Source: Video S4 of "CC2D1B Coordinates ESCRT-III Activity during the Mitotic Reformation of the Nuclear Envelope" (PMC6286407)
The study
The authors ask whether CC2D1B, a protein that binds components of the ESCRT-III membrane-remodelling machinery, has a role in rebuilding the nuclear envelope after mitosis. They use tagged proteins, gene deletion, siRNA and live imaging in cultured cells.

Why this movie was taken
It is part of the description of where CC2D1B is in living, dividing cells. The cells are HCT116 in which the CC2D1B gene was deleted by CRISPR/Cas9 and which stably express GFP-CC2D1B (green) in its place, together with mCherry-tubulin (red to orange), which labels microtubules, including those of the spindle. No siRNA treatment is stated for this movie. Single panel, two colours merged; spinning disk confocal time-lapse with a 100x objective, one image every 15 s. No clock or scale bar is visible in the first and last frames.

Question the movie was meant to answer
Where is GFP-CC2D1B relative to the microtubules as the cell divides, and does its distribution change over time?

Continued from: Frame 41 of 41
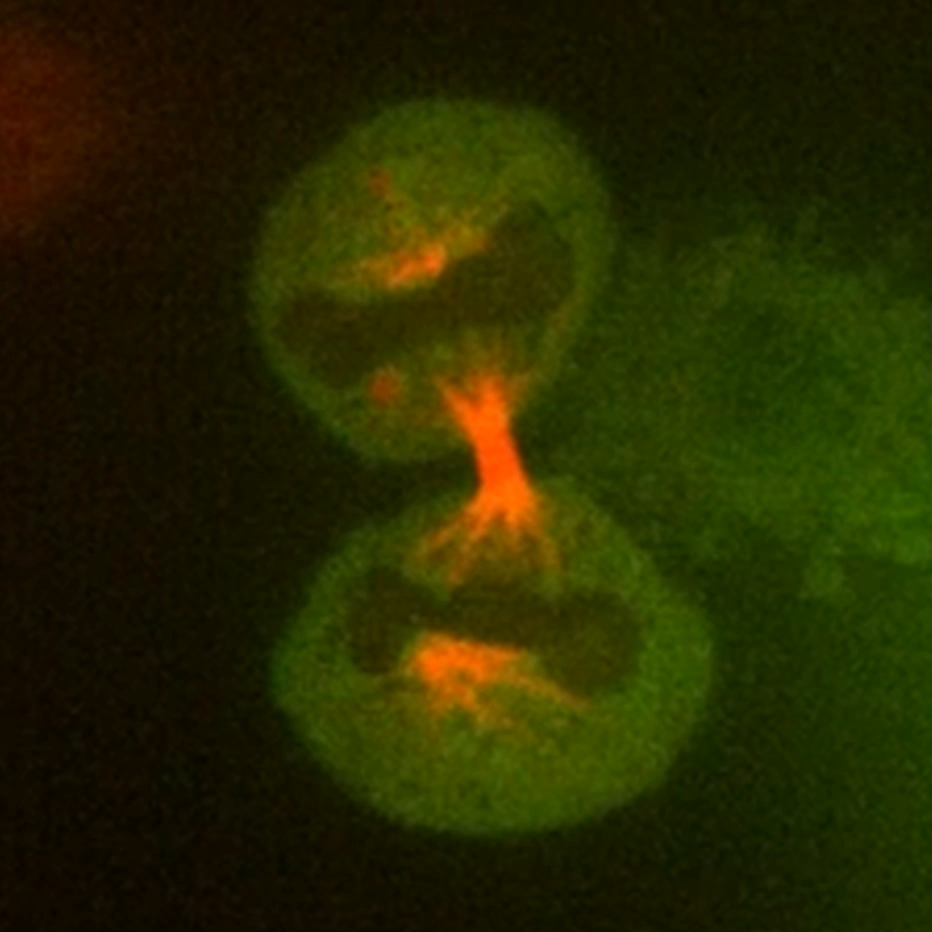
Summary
The dividing cell rebuilds two nuclear envelopes while its furrow closes, and CC2D1B briefly gathers at the chromatin surfaces meanwhile. In anaphase (0 to about 75 s), CC2D1B is mostly diffuse as the furrow cuts inward. Dots appear from about 90 to 105 s and by 150 s sit mainly at the margins of the presumed chromatin. By about 225 s they also line its pole-facing side, and by 300 s they face the midzone, some at the ends of microtubule bundles. They stay most numerous, at roughly twenty, until about 330 s. Most are gone by 450 s; isolated sites brighten again until about 570 s, and none remain at 600 s.

Meanwhile, microtubules retreat from the chromatin and the furrow packs the midzone into one stalk. In other human cells, ESCRT-III assembles at the reforming envelope and recruits spastin to remove microtubules (PMC12607486). CC2D1B, which binds ESCRT-III, probably acts at envelope gaps, but envelope, ESCRT-III and sealing are not visible here. In a companion movie with a membrane-like label, similar CC2D1B dots sit on membrane growing inward from the chromatin margins. A C2-domain mutant shown in another companion movie forms no comparable dots, so they need an intact C2 domain. Abscission has not occurred by the end.

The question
CC2D1B's distribution clearly changes: diffuse (frames 1 to 6), dots beside the chromatin and near the polar caps (11 to 16), more dots facing the midzone (21), then mostly diffuse (31) and entirely so (41). It never coats the spindle or visibly enriches in the midzone stalk. Some dots sit where microtubules meet chromatin, most convincingly at a midzone bundle end and at the tip of a polar microtubule arm around frame 21. Others have no obvious microtubule, and a few flash in the cytoplasm away from chromatin. ESCRT-III's CHMP7 can assemble at the envelope without microtubules (PMC8324300), so meeting a microtubule need not be what recruits CC2D1B.

The movie answers clearly for timing and partly for position, because one optical section with unlabelled chromatin cannot establish contact. The diffuse signal halves steadily over the movie, mostly bleaching, so faint late dots may be missed. The dots vanish far faster than that, so their loss is real or a matter of focus.

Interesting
1. CC2D1B sites appear in order: margins, pole-facing side, then midzone-facing side, and one at a bundle end lasts about three minutes (about 315 to 495 s). Thick bundles may delay sealing. Confidence is moderate, since dots can leave focus. Image volumes with chromatin, envelope and CHMP4B labels, then deplete spastin and ask whether these sites last longer.

2. That bundle-end dot dims by 450 s, brightens again, then disappears by about 510 s. CC2D1B may reassemble at a gap that failed to close or reopened. Confidence is low: midzone microtubules stay sharp, but the dot itself could move through the section. Fast volumetric imaging with a nuclear import reporter would show whether each loss matches closure.

3. One daughter has a tubulin-positive patch between nucleus and furrow, diffuse at 300 s, a distinct round spot from about 390 s and still there at 600 s, away from its polar cap and without extra CC2D1B. It could be a centriole moving along the nucleus, which is common in HeLa cells although arrival at the bridge is only occasional (PMC2893098), a leftover microtubule clump, or a vesicle containing mCherry. Confidence is high for the late spot and low for its identity or origin. A centrin marker would test the centriole explanation.

